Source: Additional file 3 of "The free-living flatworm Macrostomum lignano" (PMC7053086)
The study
A review introducing Macrostomum lignano, a small, transparent marine flatworm, as a laboratory animal. It covers habitat, life cycle, culture, main research questions (stem cells and regeneration, ageing, genome evolution, embryonic development, sexual reproduction, bio-adhesion) and experimental methods. The worms are hermaphrodites that do not self-fertilise. They lay fertilised eggs as single cells (zygotes), each in an egg shell, and a juvenile hatches after about 5 days of development.

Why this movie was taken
It illustrates the early stages of embryonic development of this species. It appears to show one egg in a single panel, in greyscale transmitted light, with no fluorescent marker visible. No treatment or transgene is mentioned, and the worm line is not stated. The file has 48 frames. The frame interval, the total time covered, the exact starting stage and the temperature are not given, and no clock is printed. A black scale bar is at the lower right; its length is not stated.

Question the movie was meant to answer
What do the early stages of development look like in a living M. lignano egg, and how do the shape and appearance of its contents change over time?

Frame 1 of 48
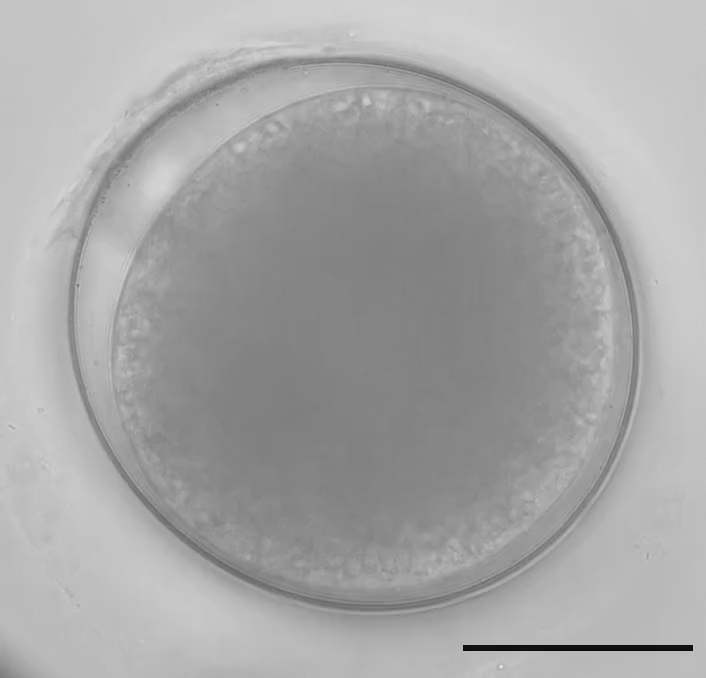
The subject is a fertilised *Macrostomum lignano* egg, apparently still a single cell: one smooth, round outline fills most of the shell, with no cleavage furrow or boundary between blastomeres. A division plane lying parallel to the focal plane could be missed, so the zygote stage is likely rather than certain.

In this flatworm the oocyte carries its own yolk, and egg-derived granules help build the shell. The dense store that must feed the embryo until it hatches probably makes the interior opaque, hiding the nuclei and spindle. Only the thin periphery passes enough light to show individual granules and clear vesicles, likely yolk and lipid. The cell sits off-centre, leaving a fluid-filled perivitelline space, widest on one side, into which it can change shape. Wispy material clings outside the shell, perhaps the adhesive that fixes eggs to a substrate. I cannot identify a polar body, so the animal pole is unknown.

In earlier work, the first divisions follow a spiral pattern, then development departs from it as some yolk-rich blastomeres spread to enclose the others. The movie asks how this living cell divides and rearranges; cortical deformation and furrowing should be the first readable signs.

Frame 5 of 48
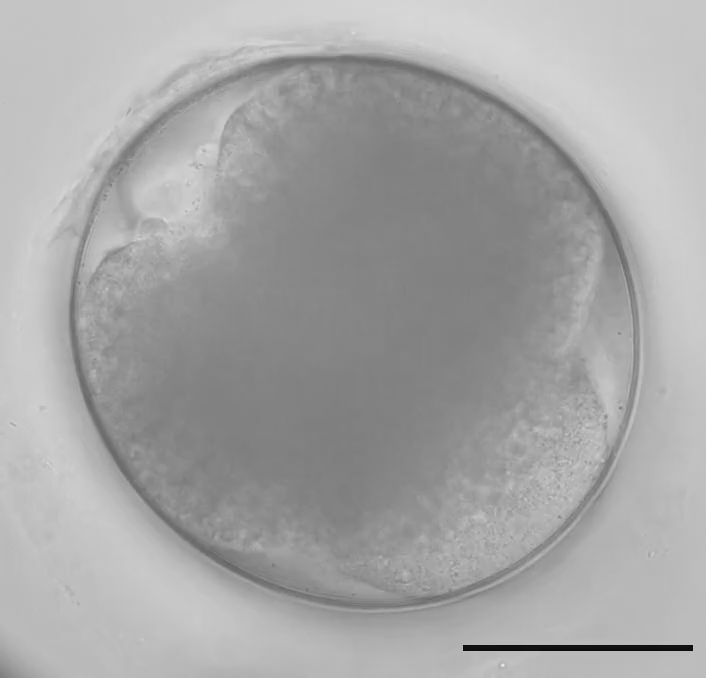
The cell leaves its resting shape and deforms strongly, probably as its cortex contracts around meiotic completion or the onset of first cleavage. It stays nearly round through frame 4, then by frame 5 is deeply indented on the side of the wide perivitelline space, with its flanks pressed against the shell. Active actomyosin tension is the likely cause, though nothing here reports it. The cell also fills more of the shell's section than before, so it probably changes shape in depth as well.

Opposite the indentation, a paler, finely granular lobe bulges between two shallower constrictions. Fine granules were already gathering there by frames 3 and 4, so the cytoplasm probably began sorting before the surface buckled, excluding coarse yolk from this region. The lobe recalls the transient polar lobes of some other spiralians, but large cytoplasmic protuberances are known from *Macrostomum* oocytes and cleaving eggs (PMC3379954), so it may be one of these.

Clear, rounded bodies lie in the indentation. They could be polar bodies, three of which are extruded at the animal pole in this species (PMC3379954), or cortical blebs. No continuous boundary crosses the opaque interior, so I cannot call this a completed division; a transient contraction remains possible.

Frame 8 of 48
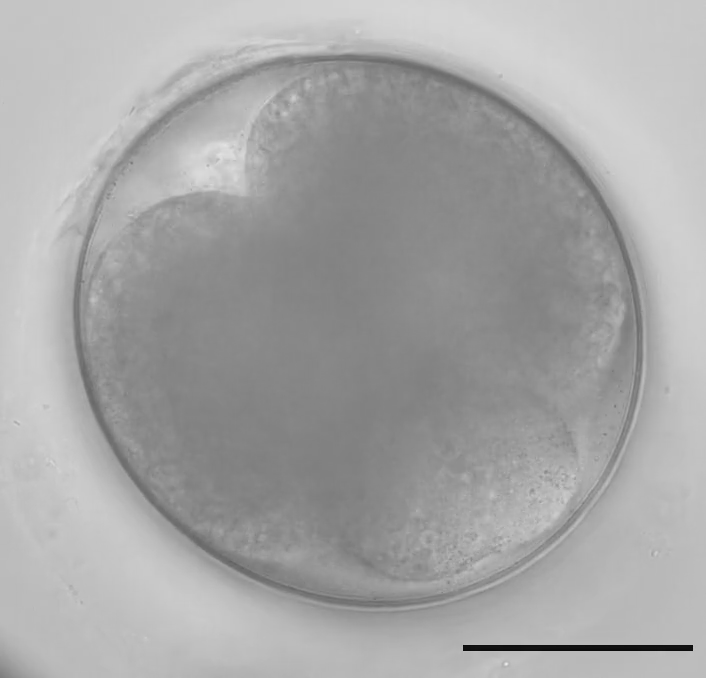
The egg now looks three-lobed: two large, yolk-rich convexities and a paler lobe, as expected of a first cleavage that is under way but not shown to be complete. The indentation beside the wide perivitelline space becomes shallow and blurred in frame 6, then reopens by frame 8 as a sharp cleft between two smooth, convex surfaces. Cortical tension may relax and rise again as the furrow advances, although slight focus shifts could exaggerate the change.

The paler, granular lobe opposite is not resorbed. From frame 6, curved margins trace it inward beneath or behind its larger neighbours, and by frame 8 it has drawn in from the shell with a nearly round outline. Some molluscs and annelids pass through a similar trefoil shape, when a polar lobe is pinched in beside two forming blastomeres. A large cytoplasmic protuberance of the kind known in *Macrostomum*, or a separate blastomere poor in coarse yolk, would look much the same here. Opacity hides whether the lobe's neck is open, so I cannot count separated cells.

A clear body with granules is again visible in the cleft, which favours polar bodies over brief blebs, without proving it.

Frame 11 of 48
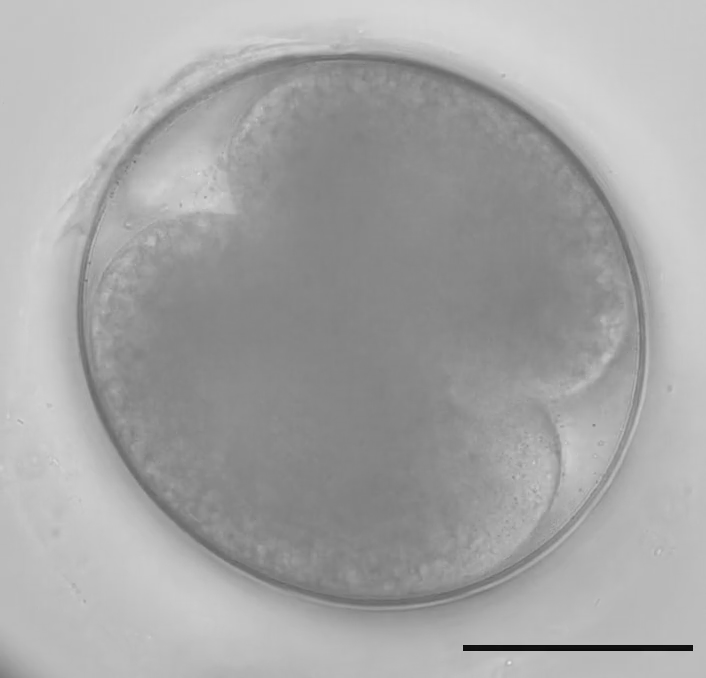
The embryo now looks most like a two-cell stage, with the pale lobe's contents apparently joining one blastomere. By frame 9 the constriction between the lobe and the larger cell beside it is gone, leaving one smooth outline with coarsely granular cytoplasm along its former line. On the lobe's other side, a cleft opens through frames 10 and 11 against the second large cell. This cleft lies roughly opposite the first, as expected of a furrow that has cut around the egg, although opacity still hides whether the cells have fully separated.

One-sided merging strengthens the polar-lobe comparison: in some molluscs and annelids, a lobe flows into one daughter, giving it extra cytoplasm. A protuberance that simply flattens back would do the same without any special contents, and such blebbing is described in *Macrostomum* (PMC3379954). Here, fine granules remain in a narrower patch on one cell, so the daughters may inherit unequal contents. Still, a separate blastomere slipping behind its neighbour, or a focus shift, could mimic fusion.

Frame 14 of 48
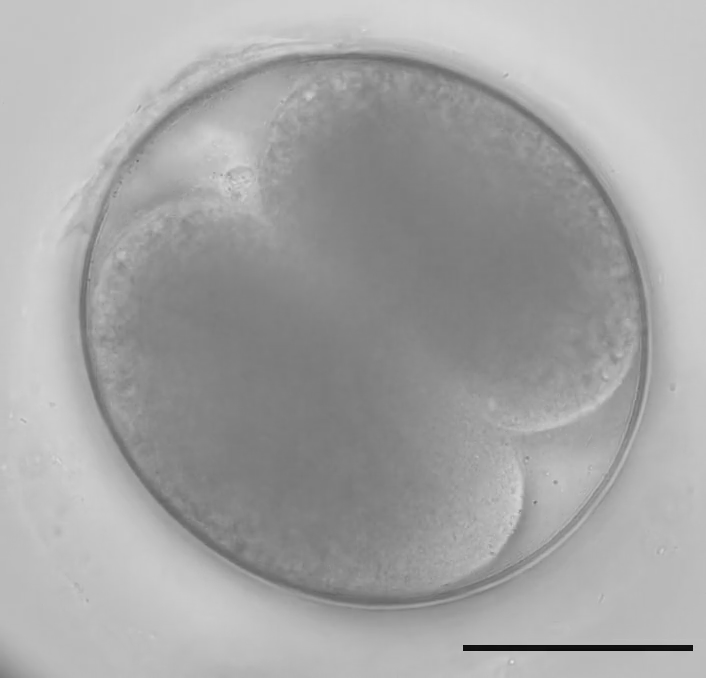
The embryo now reads clearly as two cells, as cleavage resolves into a boundary between sister blastomeres. A paler band starts to show in frame 12 and by frames 13 and 14 links the two clefts, separating two dense, yolk-rich masses. The cells probably round up along their contact, thinning the light path there, while coarse yolk stays away from the new cortex; whether the last cytoplasmic bridge has closed remains hidden.

A clear sphere packed with granules comes into focus in the first cleft by frame 13 and persists in frame 14. Its size and position at the division plane make a polar body likely, placing the animal pole at that cleft.

The finely granular region would then lie near the vegetal side. It stays continuous with one blastomere and rounds away from the shell with it, which weakens the separate-cell reading. That cell looks slightly larger in this plane, so an unequal, lobe-assisted division is plausible but unproven.

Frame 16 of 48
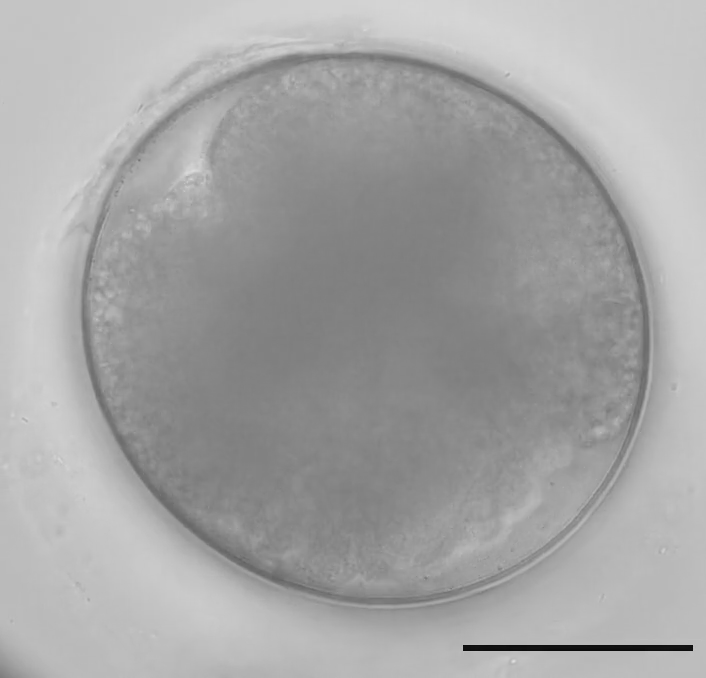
The two rounded blastomeres lose their simple outlines and spread against each other and the shell, probably as they enter second cleavage. By frame 15 the pale band between them has disappeared and both clefts have narrowed. That band therefore reflected the cells' rounded shape, and its loss need not mean that they have fused.

New partitions may be forming. In frame 15, shallow breaks appear in the outer margin of each cell, away from the first cleft. By frame 16, a short crease touches the shell beside the smaller blastomere, and a paler zone extends inward near it, separating denser yolk masses. This would fit a second furrow crossing the first, but no complete boundary is visible, so four cells cannot be counted.

The finely granular side becomes a low, uneven margin with overlapping edges, as if cells are tilting out of the focal plane. Adhesive flattening between divisions, as suspected at frame 6, could explain much of this without a new division.

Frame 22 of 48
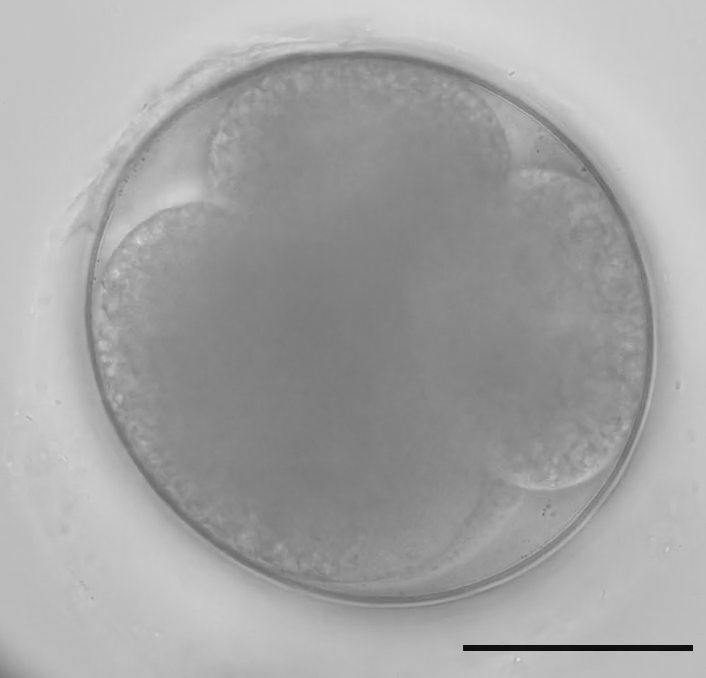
The embryo completes at least part of its second cleavage: one of the two blastomeres, the slightly smaller one, now shows as two rounded cells. Its outer margin shows only a faint notch at frame 21, then opens by frame 22 into a sharp, fluid-filled cleft. The site was marked earlier: the shallow break of frame 15 lay there, and from frame 17 a step between denser and paler cytoplasm ran inward from it. The furrow therefore probably formed while adhesion held the daughters flat, and rising cortical tension then exposed it. The frame 16 crease lay elsewhere.

The other, larger blastomere keeps one outline. A second, blurred margin on its vegetal side could be a fourth cell lying below, so asynchronous division and a tilted four-cell embryo both remain possible.

Before rounding, the finely granular side bulged as a small lobe at frame 18, flattened at frame 19 and smoothed by frame 20. This repeats the earlier lobe and suggests a transient protrusion, lobe or bleb, at each cleavage, though a cell shifting through focus could mimic it. A small granular sphere appears in the vegetal cleft at frame 21 alone. It may be a bleb or a displaced polar body, so the animal pole is less secure.

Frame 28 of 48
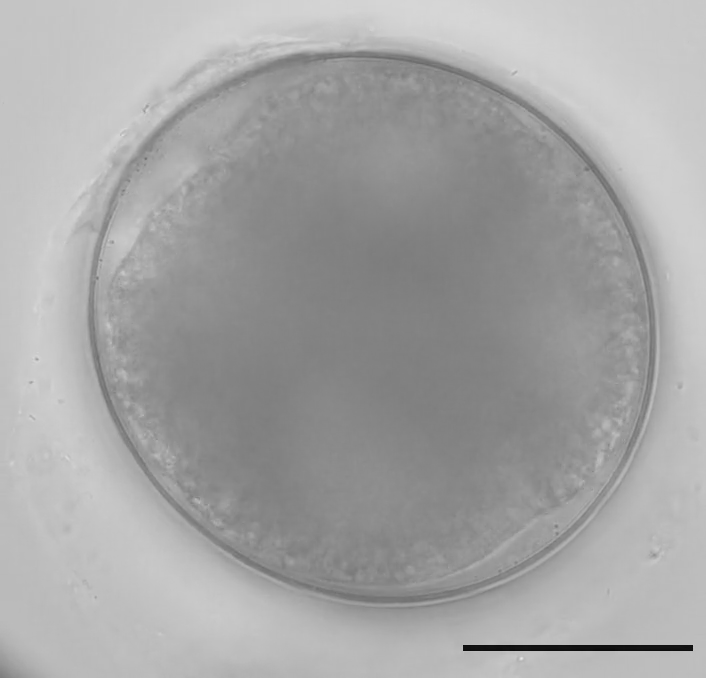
The embryo probably reaches four cells, then compacts. At frame 24 the two daughters seen earlier are at their roundest, and paler bands now mark their mutual boundary and that of the outer one with the large blastomere. The large blastomere is also briefly notched along its outer margin. This is the best sign yet that it divides too, lagging its sister or only rounding up later, although no partition can be followed inside it.

From frame 25 the notch and bands fade and the clefts steadily shallow, until by frame 28 one nearly smooth outline remains with thin fluid spaces. The blastomeres probably spread adhesively as cortical tension relaxes, rather than fusing. A small pale patch is already present inside each rounded daughter at frame 24. Patches persist and look broader through the flattening; about four can be made out at frame 28, the one toward the first cleft being faintest. They are probably yolk-poor cytoplasm around nuclei that have re-formed after division, consistent with four cells in interphase, but without a nuclear marker this remains a guess.

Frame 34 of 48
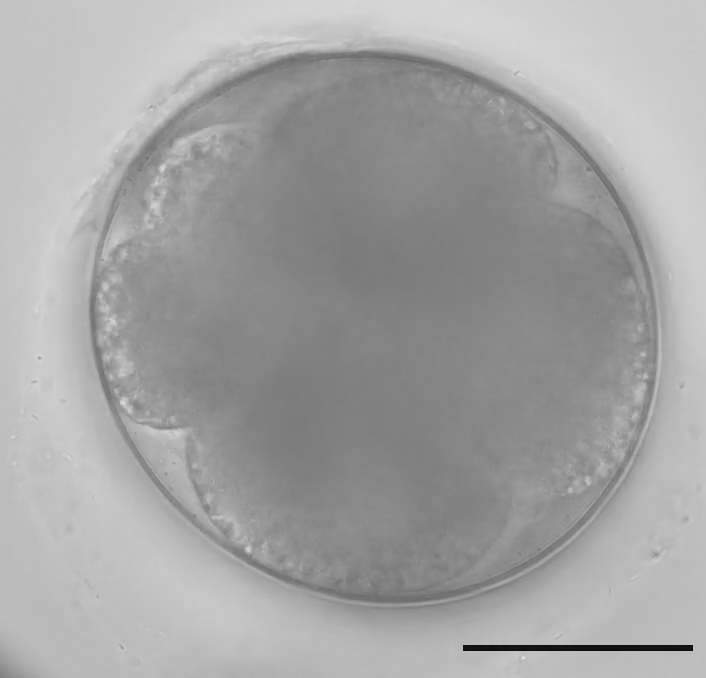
The embryo leaves its compact resting state as four cells and appears to begin third cleavage. The blastomeres stay flattened through frame 30, then round up asynchronously, the larger first blastomere's descendants leading. The cleft between its two daughters reopens at frame 31, where the brief notch appeared at frame 24, and is deep by frame 32. Its return at the same place strongly supports an existing division between two cells. The earlier pair, descended from the smaller blastomere, follows: fluid first shows between them at frame 33 and a sharp cleft at frame 34. This reverses the order of second cleavage, when the smaller blastomere's daughters rounded first.

Also by frame 34, one of the larger blastomere's daughters breaks its smooth arch beside the first cleft into two bulges, the smaller packed with granules. This is probably a new third-cleavage furrow cutting off a cell toward the presumed animal pole, although a hidden neighbour rising into focus could look similar.

The pale patches are clear at frames 29 and 30, then fade unevenly as the cells round. This fits nuclear breakdown at mitotic entry, but shape change alone could blur them.

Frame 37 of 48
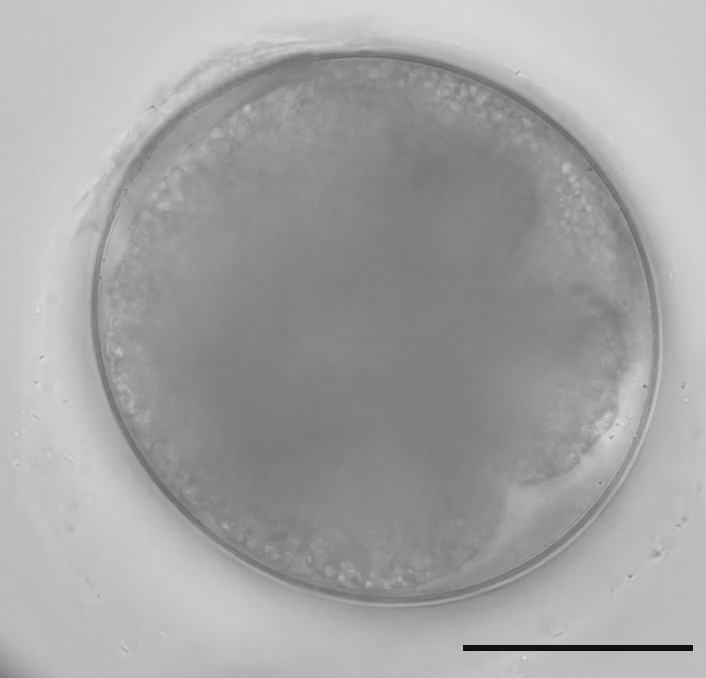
The embryo's cells probably finish a round of rounding and spread together again, but out of step. The small granular cell beside the first cleft broadens at frame 35, so that it looks similar in size to its neighbour, and flattens along the shell by frame 36. A nearly equal division would fit third cleavage in *Macrostomum*, where the micromeres are almost as large as the macromeres (PMC3379954), though spreading would also enlarge it in this plane. The fluid-filled cleft between the larger blastomere's daughters shrinks to a small triangle by frame 36 and is sealed by frame 37, as expected if adhesion overtakes cortical tension.

The earlier pair does the opposite. Their mutual cleft stays open through frame 36, and the dense cell beside the first cleft sinks away from the shell beneath a granular rim. By frame 37, the vegetal-side cell has also pulled back from the shell, widening the fluid space. Granular cytoplasm now covers the sunken cell and fills the former cleft, ending at a new indentation. This may be a new cell from a later third cleavage on this side, or a cell from another level spreading into the gap. Opacity still prevents a firm count.

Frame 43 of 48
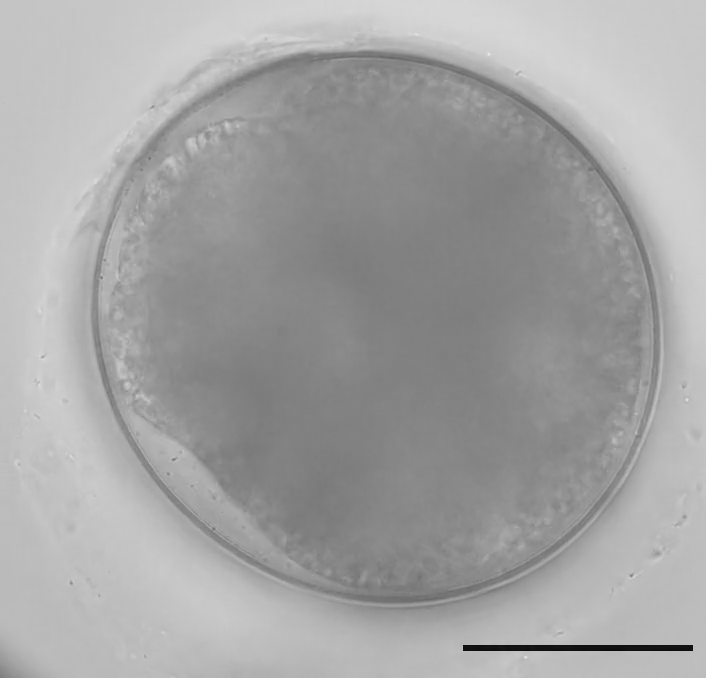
The embryo completes another spreading phase, then starts to round up again, beginning with the larger first blastomere's descendants. The vegetal cleft left at frame 37 fills within two frames, and by frame 39 the blastomeres share one nearly smooth outline. The indentation beside the earlier pair also vanishes, so it gives no independent proof of a new cell there.

Pale patches return as the cells flatten, clearest at frames 40 to 42, and some are weaker by frame 43. Their recurrence in the compact phase supports yolk-poor cytoplasm around re-formed interphase nuclei, though it does not prove it.

Fluid gathers beside the first cleft from frame 40, where a convex cell on the larger blastomere's side rounds away from its neighbour. Then, between frames 41 and 42, the surface over the old boundary between the larger blastomere's daughters abruptly pulls off the shell, while the thin fluid layer beside the earlier pair's vegetal-side cell closes. Cortical tension probably rises locally, moving perivitelline fluid around the embryo. This may herald the next cleavage, but no new furrow can be followed inward.

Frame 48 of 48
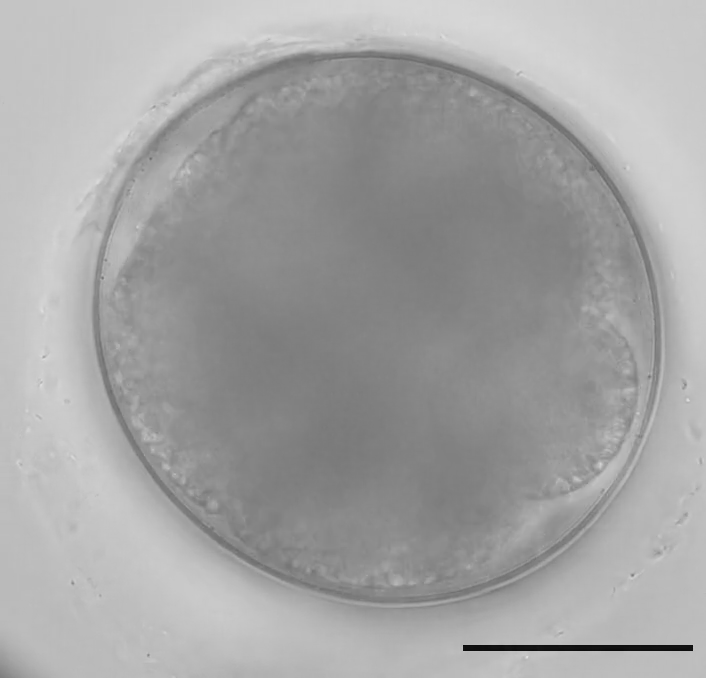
The embryo's rounding phase passes from one blastomere lineage to the other, probably as asynchronous cell cycles drive successive rises in cortical tension. Between frames 43 and 45, the surface over the larger first blastomere's daughters deepens into a sharp cleft, and by frame 45 a small convex cell stands out beside the first cleft, after a recess formed there at frame 44. Both flatten at frame 46, leaving only a remnant notch that is almost gone by frame 48.

As that side spreads, the vegetal cleft, first visible at frame 45, widens. A cell of the earlier pair's side rounds up from frame 47 and by frame 48 is convex, set off by the fluid-filled cleft on one flank and a granular indentation on the other. The same order, with the larger blastomere's descendants first and the earlier pair's later, appeared at frames 31 to 37. Two rounds in the same order suggest an inherited lag between lineages, though one embryo cannot establish it.

The rounded cell's narrow outline and the return of the indentation revive the possibility, discounted at frame 43, of a separate cell here. More than four cells are likely, but opacity prevents a count, and no enclosing yolk-rich cells are recognisable yet.

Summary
The zygote carries its own yolk and divides inside a firm shell, with perivitelline fluid filling the spaces its cells vacate. Its single smooth outline (frame 1) buckles by frame 5 as first cleavage probably begins, and a finely granular lobe bulges opposite the main indentation. By frame 11 the lobe is continuous with one blastomere, and by frames 13–14 a pale boundary separates two cells, the one that took up the lobe looking slightly larger.

The blastomeres flatten, then the smaller one shows as two rounded daughters at frame 22. Four cells are probable by frame 24, when the larger blastomere is also notched, and best supported at frames 31–34, when its cleft reopens at the same place and the earlier pair's cleft follows. Between these phases the embryo compacts (around frames 28–30 and 39), probably as adhesion overtakes cortical tension.

A small granular bulge at frame 34, a granular layer over the earlier pair at frames 36–37 and a narrow rounded cell at frame 48 suggest further cleavage. Real times are unknown.

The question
The movie answers partly. Early development appears as repeated cell rounding, cleft formation and flattening within a shell whose section stays within about 1.5%. Frame 1 shows the probable zygote, frames 11–14 two cells, frame 22 at least three, and frame 34 four or more. Frames 28 and 39 show compaction, when outlines nearly merge but pale internal patches indicate that organisation persists.

Yolk opacity and the single focal plane hide nuclei, spindles and many boundaries, so exact cell numbers, spiral geometry and later division timing stay unresolved. In *Macrostomum*, the four yolk-rich macromeres 2A–2D start to enclose the other cells at the 16-cell stage (PMC3379954); such cells are not recognisable by frame 48.

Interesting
1. The egg forms a finely granular, coarse-yolk-poor lobe (frames 5–11) that appears to join one blastomere, with a weaker bulge at frame 18. It could segregate developmental factors, like a polar lobe, or be one of the large cytoplasmic protuberances known in *Macrostomum* oocytes and cleaving eggs (PMC3379954). Confidence in a polar-lobe role is low, because a cell shifting through focus could also mimic it. Membrane labelling in three dimensions, lineage tracing and lobe removal would test this.

2. The embryo alternates between rounded and compact states (rounded at frames 22–24, 31–36 and 42–48; compact at 28–30 and 39–41). Pale patches appear in rounded daughters at frame 24, persist through compaction and fade as cells round again. Cortical tension may cycle with mitosis, and the patches may be yolk-poor cytoplasm around nuclei that re-form after division. Confidence is moderate for the alternation and low for the nuclear link. Live histone and myosin reporters would test it.

3. The two first blastomeres' descendants appear out of step, and the order changes. At second cleavage the smaller blastomere's daughters round first (frame 22, against frame 24). In the next two rounds the descendants of the larger, lobe-receiving blastomere lead (frames 31–32 against 34, and 42–45 against 47–48). Inherited cytoplasm might affect timing, but confidence is low in one embryo. Nuclear tracking across many embryos would separate a true shift in division timing from a difference in rounding alone.

